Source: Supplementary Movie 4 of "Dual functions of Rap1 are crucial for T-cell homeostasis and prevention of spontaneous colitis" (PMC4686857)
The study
The authors delete Rap1a and Rap1b specifically in mouse T cells and test what this does to the way the cells interact with blood vessel walls and travel round the body.

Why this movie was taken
It belongs to flow-chamber tests on primary mouse T cells. Naive T cells lacking Rap1 (Rap1-/-) are infused over a monolayer of LS12, a human endothelial cell line made to express mouse ICAM-1 and pre-treated with TNFα. A companion movie shows Rap1 f/f control T cells. Single panel, with no fluorescent marker; the methods describe phase-contrast imaging with a 10x objective, at 37 °C and a shear stress of 2 dyne per square cm. The assay was run with or without the chemokine CCL21; this movie is probably without it, but the caption does not say. The methods give 3.3 ms between recorded images; whether the movie keeps that interval is unsure. No clock or scale bar is visible in the frames supplied, and flow direction is not stated.

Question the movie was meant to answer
How do T cells without Rap1 behave as flow carries them over the endothelial layer, and how fast do they move?

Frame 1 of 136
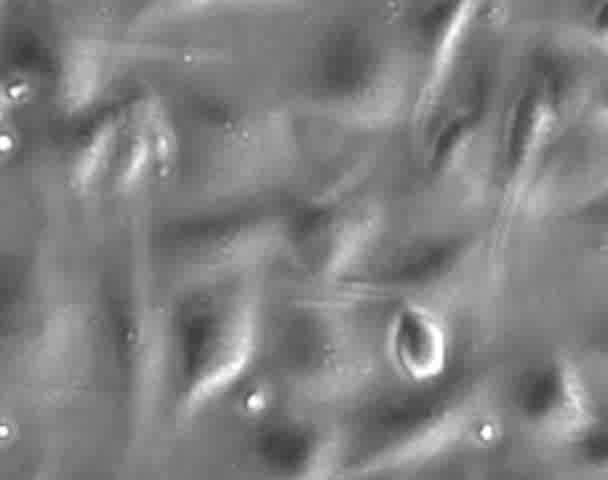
This flow chamber is a stand-in for a blood vessel wall. Elongated LS12 endothelial cells form the floor, their thick or ridged parts showing as bright and dark streaks in phase contrast, and naive T cells pass over them in the stream. In vessels, selectins and some integrins catch a T cell through bonds that form and break within a fraction of a second, so the cell rolls far slower than the fluid. Chemokine then switches on Rap1, whose GTP-bound form helps the integrin LFA-1 grip ICAM-1 firmly enough to stop the cell. In other work, resting Rap1-GDP does the opposite and restrains rolling, through the kinase LOK and phosphorylation of ERM proteins (PMC7413538). Losing Rap1 could therefore remove a brake on rolling as well as an aid to arrest. The test is whether these cells still tether, whether they roll or arrest, and how fast they move.

The floor looks largely continuous, with no obvious gaps. The few small, round, refractile cells, near the upstream or downstream margins and over the lower part of the layer, are probably the T cells. They are compact, with no visible spreading or flattening, as expected of unactivated lymphocytes. The much larger bright-rimmed body is probably a rounded endothelial cell belonging to the floor. A single frame cannot tell a rolling T cell from an arrested one.

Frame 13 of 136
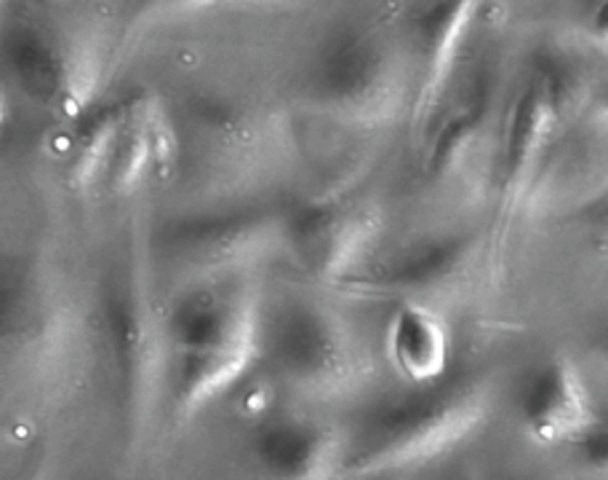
Without Rap1, the T cells still catch on the endothelium and roll. Four of the small round cells, confirming them as T cells, creep in one direction, which sets downstream, covering from about one to several cell diameters. Thin streaks beside them are probably cells in free flow, moving far enough to blur within one exposure. The rollers must therefore be held back by bonds to the wall.

Their pace is uneven, as expected when a few bonds carry each cell. One cell near the upstream margin jumps, almost stalls, then moves again, its outline alternating between round and oblong as if it turns over. Its neighbour speeds up, and the most downstream cell lurches once, probably as bonds broke before new ones formed. L-selectin probably provides much of this grip; LFA-1 binding ICAM-1 may add to it, but the movie cannot separate them.

A fifth small cell does not move. A similar body sits at the same spot in the companion movie, which shows this same patch of endothelium under control T cells. It was therefore probably stuck to the floor independently of this flow, and it should not be counted as a Rap1-deficient T cell that arrested here.

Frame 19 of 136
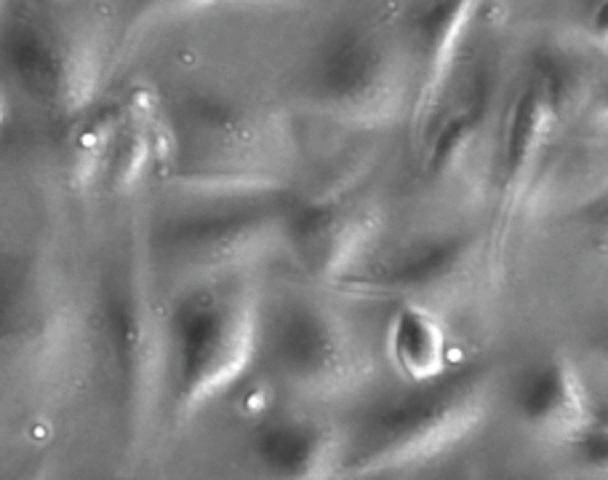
Rap1-deficient T cells can still make a new attachment under full flow. A round T cell appears at the downstream edge of the large rounded cell and then creeps less than one diameter. It is probably the cell seen just before as a streak travelling along the same line, several diameters per frame. Its first bonds would then have cut its speed more than tenfold within about two frames, perhaps helped by the raised body slowing or deflecting it.

Grip differs among the other rollers. The upper cell near the upstream margin accelerates across an endothelial ridge, its oblong outline swinging round as if it tumbles, probably on fewer bonds. Its neighbour and the most upstream cell advance only one to two diameters. The most downstream cell lurches out of view, still near wall speed. None of these visibly stops. That fits LFA-1 that is not fully engaged, but a naive T cell that has met no chemokine may roll without stopping whether or not it has Rap1.

At this shear, 3.3 ms per frame would make the streaks implausibly fast for near-wall flow, so the real interval is probably longer.

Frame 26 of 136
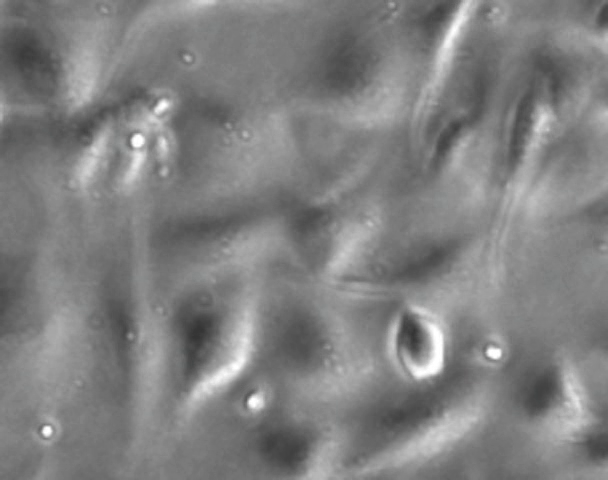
Bond turnover lets the Rap1-deficient T cells alternate between lurching and gripping. The lower of the two neighbouring rollers surges about two and a half diameters within roughly three frames, then slows to a creep. Its brief stretching along the flow is probably motion blur. The likely sequence is that rear bonds break faster than front ones form, and then a fresh contact takes the load. The newly attached cell also jumps more than a diameter away from the rounded body, then nearly stalls, so the bare endothelium holds it without the body's shelter. The upper neighbour turns as it crosses the ridge and then barely moves, either better bonded or simply lodged there.

The most upstream roller covers only about half a diameter, while an unattached cell streaks past at about ten diameters per frame without catching. Rolling is therefore roughly twenty to over a hundred times slower, though that free cell may be higher, in faster fluid. The stalls are brief or incomplete so far, and only the originally fixed cell stays put.

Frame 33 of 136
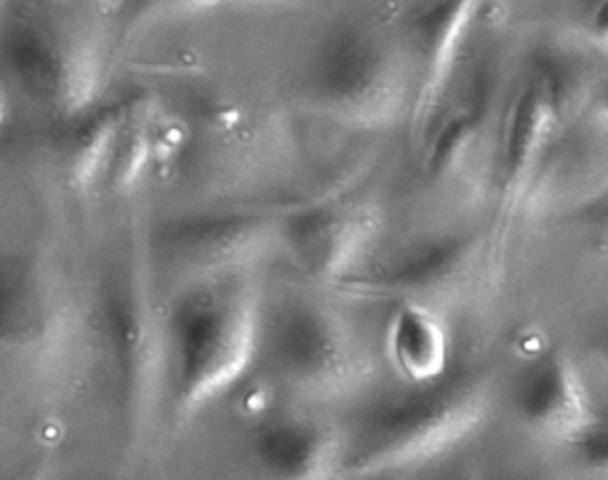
The Rap1-deficient T cells lose their holds on the wall almost as readily as they form them, so a stall does not become arrest. The upper neighbour breaks away from the endothelial ridge within about two frames, its outline changing from oblong to compact, and rolls roughly four diameters in uneven steps. Its earlier slowing was therefore a temporary hold, by bonds, by the ridge, or both. The lower neighbour nearly stalls for three frames, then rolls about two diameters across the adjacent folds. Raised endothelium probably adds drag or contact area, but the downstream roller also creeps, lurches and slows again over flatter floor, so bond turnover must contribute.

The most upstream cell advances only about a quarter of a diameter, probably on more bonds, while the fixed cell stays put. Unattached cells sweep past at roughly six to eight diameters per frame without catching. Even the fastest roller thus averages about ten times slower, keeping wall contact through each lurch rather than rejoining the stream.

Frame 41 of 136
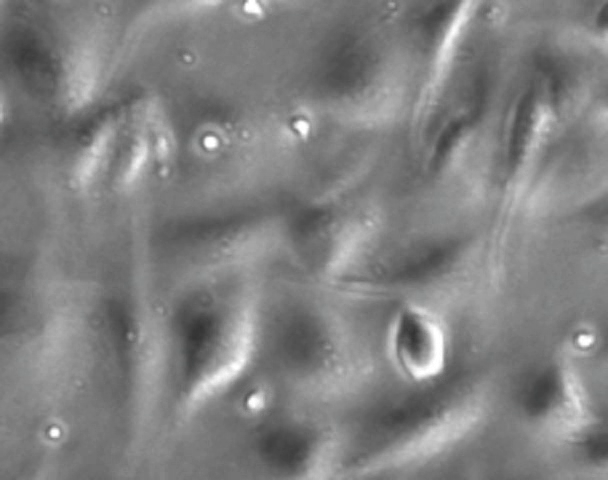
The Rap1-deficient T cells change speed independently, so local bond breakage and capture, not pulses in the flow, probably set their pace. The upper neighbour lurches first, creeps, then speeds up again, covering about four diameters while its outline swings as if it tumbles. The lower neighbour clears the folds in one quick step, then creeps as a compact sphere over flatter floor, so the endothelium still grips it without a ridge. The most downstream roller nearly holds for three frames, then surges and slows again.

Another T cell enters at the lateral edge, rolling about four diameters downstream; its first tether was out of view. The most upstream cell advances a quarter diameter, and the fixed cell stays put.

A free cell passes steadily at about six diameters per frame. If it skims the wall, each frame probably lasts some 30 to 50 ms, putting the faster rollers very roughly at 30 to 100 µm/s, a range compatible with L-selectin rolling.

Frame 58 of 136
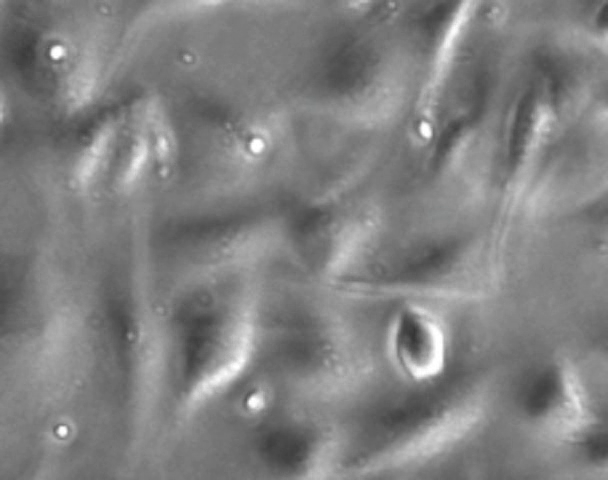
Endothelial shape seems to affect how strongly a Rap1-deficient T cell is held, but it does not turn rolling into arrest. The upper neighbour covers about five diameters in six frames, its outline flipping as it tumbles. At the foot of a second ridge it slows roughly ninefold, still inching forward. Slowing at two ridges strengthens the case that raised endothelium holds cells back, probably by enlarging the contact or redirecting the flow near the wall. Meanwhile the lower neighbour creeps over flat floor and then accelerates, so bond turnover still sets its pace independently.

Rollers also turn over: the most downstream cell rolls out of view, while a new one enters from upstream already at rolling speed. The most upstream cell advances only half a diameter over the whole interval, in small steps. It may carry more bonds, yet these keep renewing rather than locking. Only the original fixed cell stays put, while free cells still streak past uncaught.

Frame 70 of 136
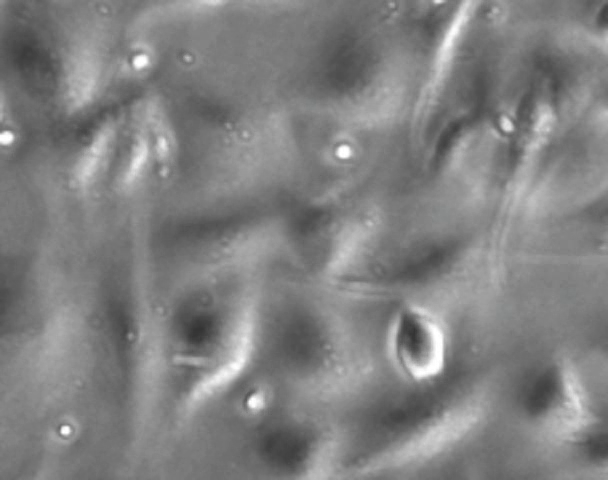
The Rap1-deficient T cells keep rolling, and one again slows at raised endothelium without arresting. The upper neighbour frees itself from the second ridge, blurs briefly as it surges about four diameters in six frames, then creeps about half a diameter over the next six at the foot of another ridge, its outline tilting. A third slowdown at a ridge fits a role for relief, but one cell's path cannot exclude chance bond formation. On flatter floor, the lower neighbour roughly doubles its pace midway, and a cell further upstream alternates lurches with slower steps; each covers about five diameters, consistent with independent bond turnover.

Another cell enters from upstream, while the slowest roller advances about a fifth of a diameter and the fixed cell stays put.

A free cell passes steadily at only a little under three diameters per frame, probably close to the wall. The faster free cells were therefore probably higher up, so the earlier tenfold slowing and frame-time estimates were too large: the quicker rollers are about sixfold slower than this cell, perhaps near 100 µm/s.

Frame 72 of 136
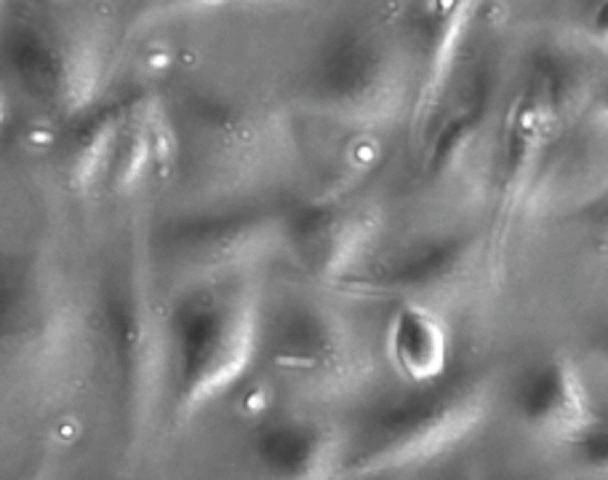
Bond turnover now gives opposite speed changes in different Rap1-deficient T cells within the same two frames. The upper neighbour breaks its hold at the foot of the third ridge, advancing more than a diameter onto it after creeping half that distance in six frames, so this slowdown too was temporary. The lower neighbour steps most of a diameter, then brakes to about a fifth, probably as a fresh bond takes the load. Meanwhile the roller further upstream does the reverse, lurching after a near-stall. A pulse in the flow could not readily explain both.

The newest upstream cell is the quickest, at nearly a diameter per frame, only about threefold slower than the free cell; it is probably held by very few, short-lived bonds.

That free cell crosses an endothelial ridge without visibly slowing, so ridges probably hold mainly cells already touching the wall. The slowest roller barely advances, and the fixed cell stays put.

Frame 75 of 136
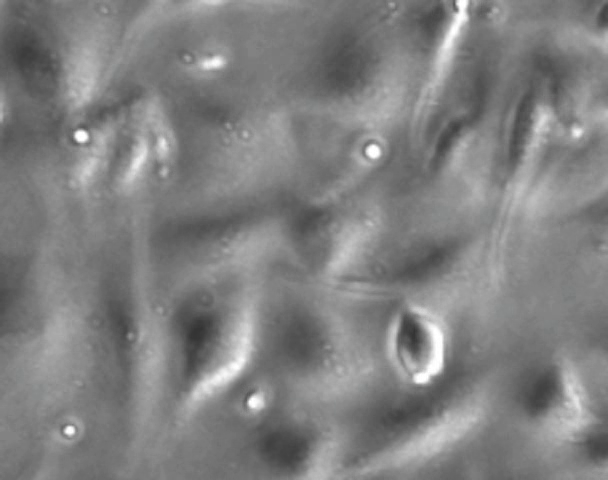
The large rounded cell intercepts a free Rap1-deficient T cell, showing how a raised obstacle can bring cells out of the stream. Still fast at first, this cell veers sideways around the body's flank as its steps shorten from about 2.9 to 2.6 and then 1.9 diameters, and its streak shrinks to a compact spot against the rim. Early slowing and sideways drift suggest diverted flow; contact or first bonds may add the final braking, but one frame cannot show a lasting tether. Meeting the body also supports a path close to the wall.

The upper neighbour instead accelerates as it clears the third ridge, so that hold has failed too. The lower one creeps about half a diameter on flat floor, probably better bonded. The newest upstream cell becomes rounder and slows as it reaches the endothelial folds, where bonds or local flow may be braking it. The slowest roller inches on, and the fixed cell stays put.

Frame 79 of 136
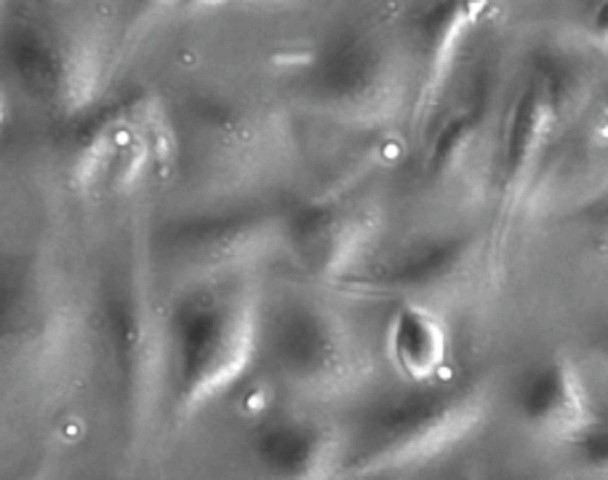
A Rap1-deficient T cell loses its last hold on the endothelium and goes back into the stream. The roller in the upstream half nearly stalls for one frame as a compact sphere, then moves more than one diameter and next about 2.4, drawing out into a streak. That nearly matches the slow free cell, so few or no bonds probably remain. My earlier statement that rollers keep wall contact through each lurch therefore does not always hold.

The cell intercepted by the rounded body is now held: it moves only about 0.2 to 0.4 diameters per frame, slowing as it edges around the rim into the downstream side. Bonds or the sheltered flow there could do this, and the same spot earlier yielded a roller that later left.

The newest upstream cell crosses the endothelial folds unevenly, about 2.4 diameters in four frames, without arresting. The lower neighbour creeps about one diameter, the slowest roller barely advances, and the fixed cell stays put.

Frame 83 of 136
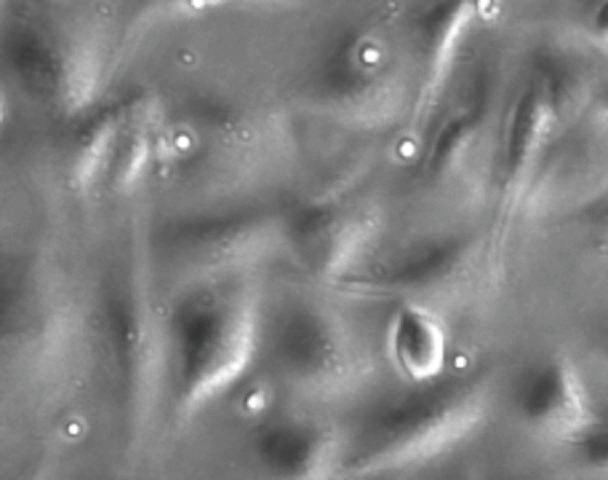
A Rap1-deficient T cell that had just torn loose is caught again at once, so losing hold need not end its contact with the vessel wall. The freed cell advances about 3.2 diameters, matching or exceeding the slow free cell, then 1.4, 0.3 and about 0.1, shrinking from a streak to a sphere. My earlier note that it went back into the stream holds only for a frame or two: it evidently stayed close enough to form new bonds. Braking without an obvious raised body points to fast-forming receptors, probably L-selectin, but local flow could help, and one near-stall is not arrest.

The newest upstream cell surges about two diameters in one frame across the folds, then brakes just beyond them. The cell held by the rounded body rolls clear of its rim yet still creeps about 0.3 diameters per frame, so the endothelium itself now grips it, as with the earlier capture there. The lower neighbour speeds up slightly at a ridge foot, so ridges do not always slow cells. The fixed cell stays put.

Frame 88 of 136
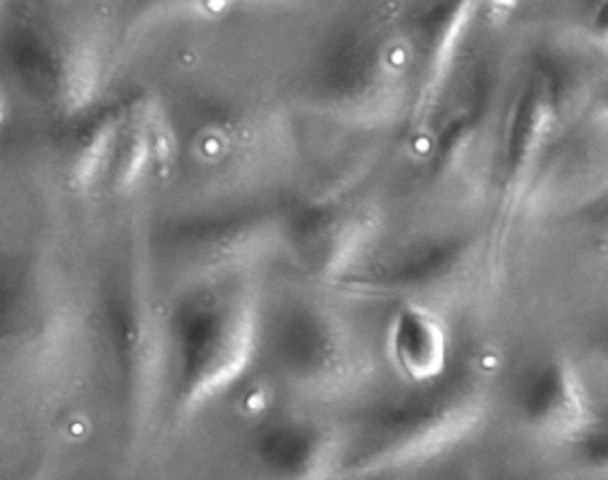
The Rap1-deficient T cells recaptured over the last few frames are already speeding up, so their new bonds give them a brake rather than a lasting hold. The cell that tore loose and was caught on open endothelium quickens from about 0.2 to nearly 0.5 diameters per frame. The cell leaving the rounded body does much the same, from about 0.1 to 0.5, and becomes oblong. Its earlier creep was therefore probably due partly to sheltered flow, and I gave the endothelium too much credit.

The nearest approach to arrest comes at the lateral edge, where a T cell lodged against a ridge moves only about 0.05 diameters per frame for four frames, then jumps a full diameter in one. Even a hold this tight therefore fails abruptly. The newest upstream cell slows beyond the folds from about half a diameter per frame to 0.2, while a second lateral-edge roller keeps a steady 0.2. A shared flow pulse thus fits poorly. The lower neighbour creeps under one diameter along the ridge foot, edging sideways as if deflected. The slowest roller advances about a fifth of a diameter, and the fixed cell stays put.

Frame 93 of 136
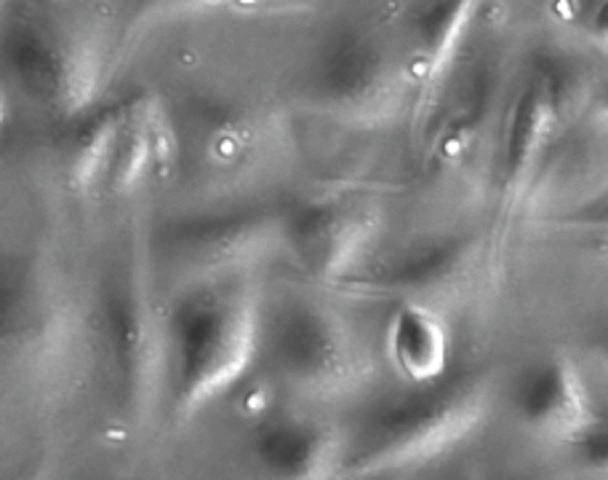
The tightest-held roller of the central field now lets go, so even a long, slow hold in a Rap1-deficient T cell remains reversible. The most upstream cell, which has crept all movie, barely shifts for three frames, then takes steps of nearly one and then one and a half diameters, blurring into a short streak. Its load was probably shared by several bonds that broke in quick succession. Nothing locks the cell in place, but that need not reflect the missing Rap1: neither of the two control T cells that roll in the companion movie stops either.

The cell captured by the rounded body also breaks away: its steps lengthen from about 0.9 to 1.7 to 2.3 diameters before it leaves view, close to the slow free cell's pace. The cell freed from the lateral-edge ridge runs on about three and a half diameters. The lower neighbour lurches about a diameter with an oblong outline, then slows. Meanwhile the recaptured cell slows from half a diameter per frame to about 0.1 near a ridge foot, and the one beyond the folds keeps its 0.2, so local bond loss explains this better than a flow pulse. Faster free cells pass uncaught, and the fixed cell stays put.

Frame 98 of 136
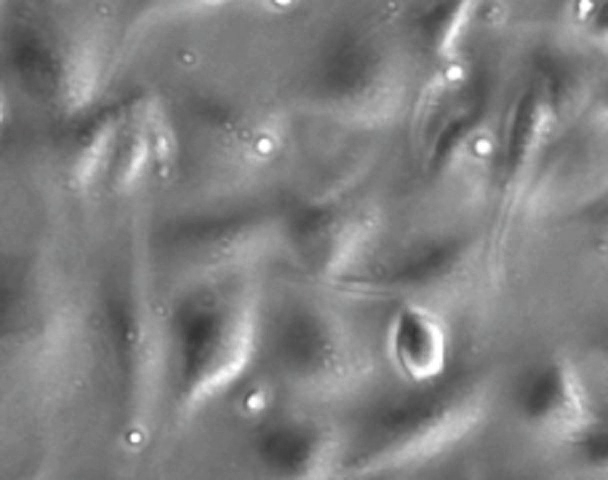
The tightest-held Rap1-deficient T cell regains its grip almost at once, so local capacity to form bonds outlasts the loss of any one set. The most upstream cell brakes from about one and a half diameters per frame to 0.6, then 0.2, then 0.1, shrinking from a streak to a sphere, on open floor with no obvious obstacle. Its release was a slip of a few frames. Its return to the same slow creep suggests that this cell, or this patch of endothelium, carries unusually many receptors or ligands.

The previously recaptured cell does the reverse: it stalls for two frames at the ridge foot, jumps about one and a half diameters as it breaks free, then nearly stalls again just beyond. The cell past the folds and the lateral-edge roller both quicken from about 0.2 to around 0.5 diameters per frame, so a small shared flow change is possible, though the upstream cell's braking argues against it as the main cause. The fixed cell stays put.

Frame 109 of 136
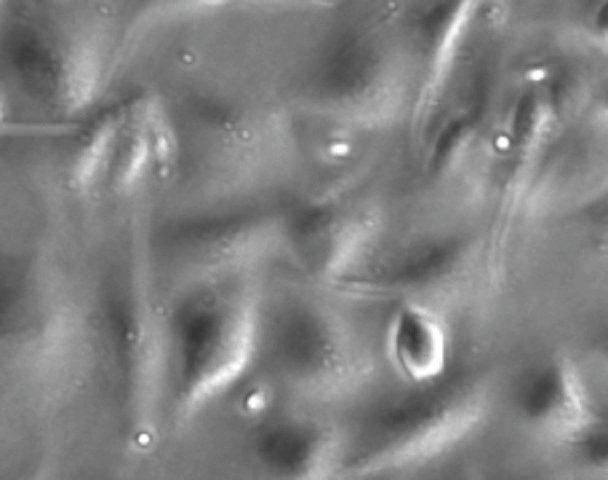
Two Rap1-deficient rollers now quicken in parallel while two others creep, so differences in grip may decide how strongly each cell responds to flow. The cell past the upstream folds and the roller crossing the downstream ridges toward the lateral edge both rise to about half a diameter per frame, slow again, then reach about 0.8 together, their outlines turning oblong through tumbling or motion blur. This strengthens the earlier possibility of small shared flow changes, although coincident bond breakage would look the same.

The other roller among those ridges instead slows from about 0.3 diameters per frame to almost nothing as it nears a ridge foot. The most upstream cell advances only half a diameter over the whole interval, so its regained grip is holding. Both probably carry more bonds or sit in slower local flow; neither shows lasting arrest.

Cells at the lateral edge leave view. A free cell streaks in upstream, its blur spanning nearly five diameters, and the fixed cell stays put.

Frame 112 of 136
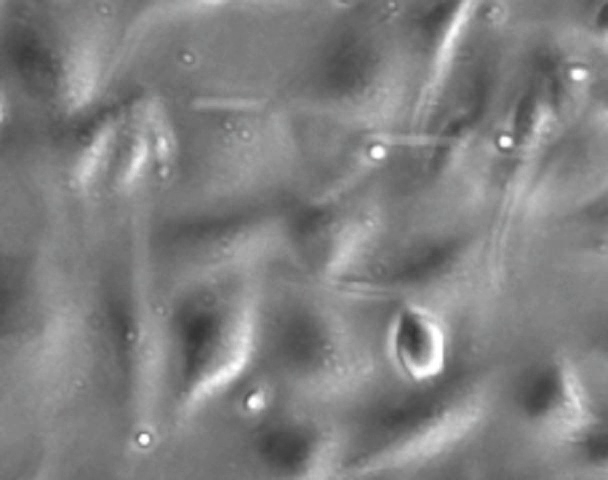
The passing free cells now act as a flow gauge, and they show that the Rap1-deficient rollers change speed without a matching change in flow. Two unattached cells keep nearly constant steps of about 7.5 and 6 diameters per frame. Over the same frames, the cell past the upstream folds brakes from about 1.5 diameters per frame to 0.5 and 0.4, rounding from an oblong to a sphere. The roller nearest the lateral edge slows from 0.8 to about 0.25, then lurches 1.5. Their brief shared braking and later split fit independent bond formation and loss, so I gave too much weight to a shared flow change last time.

The roller at the ridge foot barely moves for two frames, then edges forward, probably held by several bonds or lodged there. The most upstream cell hardly advances and the fixed cell stays put. One free cell passes close beside the braking roller in projection without catching, probably because it travels too high to touch the endothelium.

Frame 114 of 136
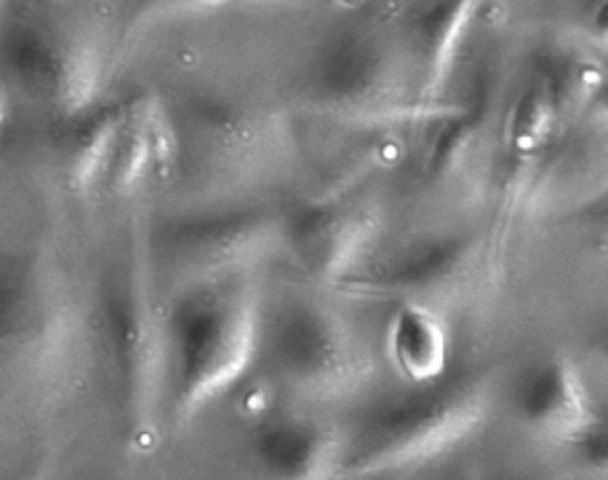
The roller held at the ridge foot now comes free, so this slowdown in a Rap1-deficient T cell was again temporary. After barely moving, it steps about half a diameter and then about 0.8, turning from round to oblong as it climbs onto the raised endothelium, probably as its remaining bonds peel off and it tumbles. A free cell streaks past close beside it as it starts to move. A nudge or disturbed flow is therefore possible, but the roller was already edging forward and keeps accelerating after that cell has passed, so bond loss fits better.

The other two quicker rollers do the opposite. The cell past the upstream folds and the one nearest the lateral edge both drop from about 0.5 to 0.3 diameters per frame, the latter just after its lurch, probably as new bonds take the load. The remaining free cell holds about six diameters per frame, so flow has not visibly changed. The most upstream roller hardly advances and the fixed cell stays put.

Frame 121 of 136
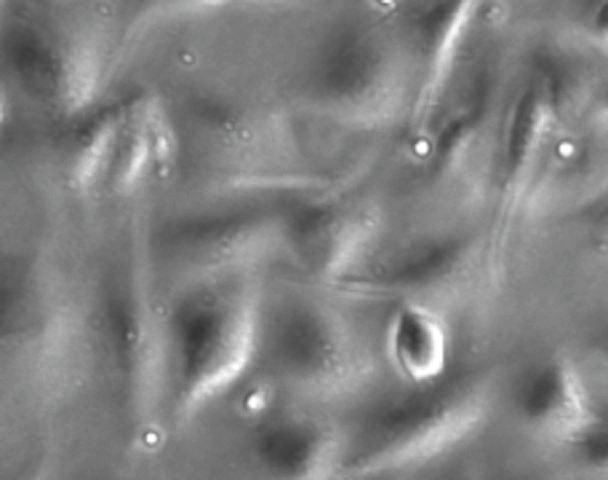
Bond turnover again makes a stall temporary. The Rap1-deficient cell past the upstream folds barely moves for three frames on fairly flat floor, then slips about a diameter over the next two, staying round, so its bonds probably failed without any change in the relief beneath it. It brakes to about 0.3 diameters per frame on reaching the foot of the ridge where the upper and lower neighbours also slowed. Shelter, larger contact or dense ligand there may help new bonds hold, so this braking cannot be put down to chance re-bonding alone.

The cell freed at the ridge foot further downstream crosses onto the downstream side. Its step shrinks from nearly a diameter to about 0.2, then stays uneven and ends near 0.15, so fresh bonds, or shelter behind the ridge, probably brake it. The roller nearest the lateral edge creeps, then leaves view.

The most upstream cell also quickens slightly after a near-standstill, advancing about 0.4 diameters in all. A small flow change is possible, but the ridge cell ends slower. A new free cell passes uncaught at seven to eight diameters per frame, too late to test flow at the switch. The fixed cell stays put.

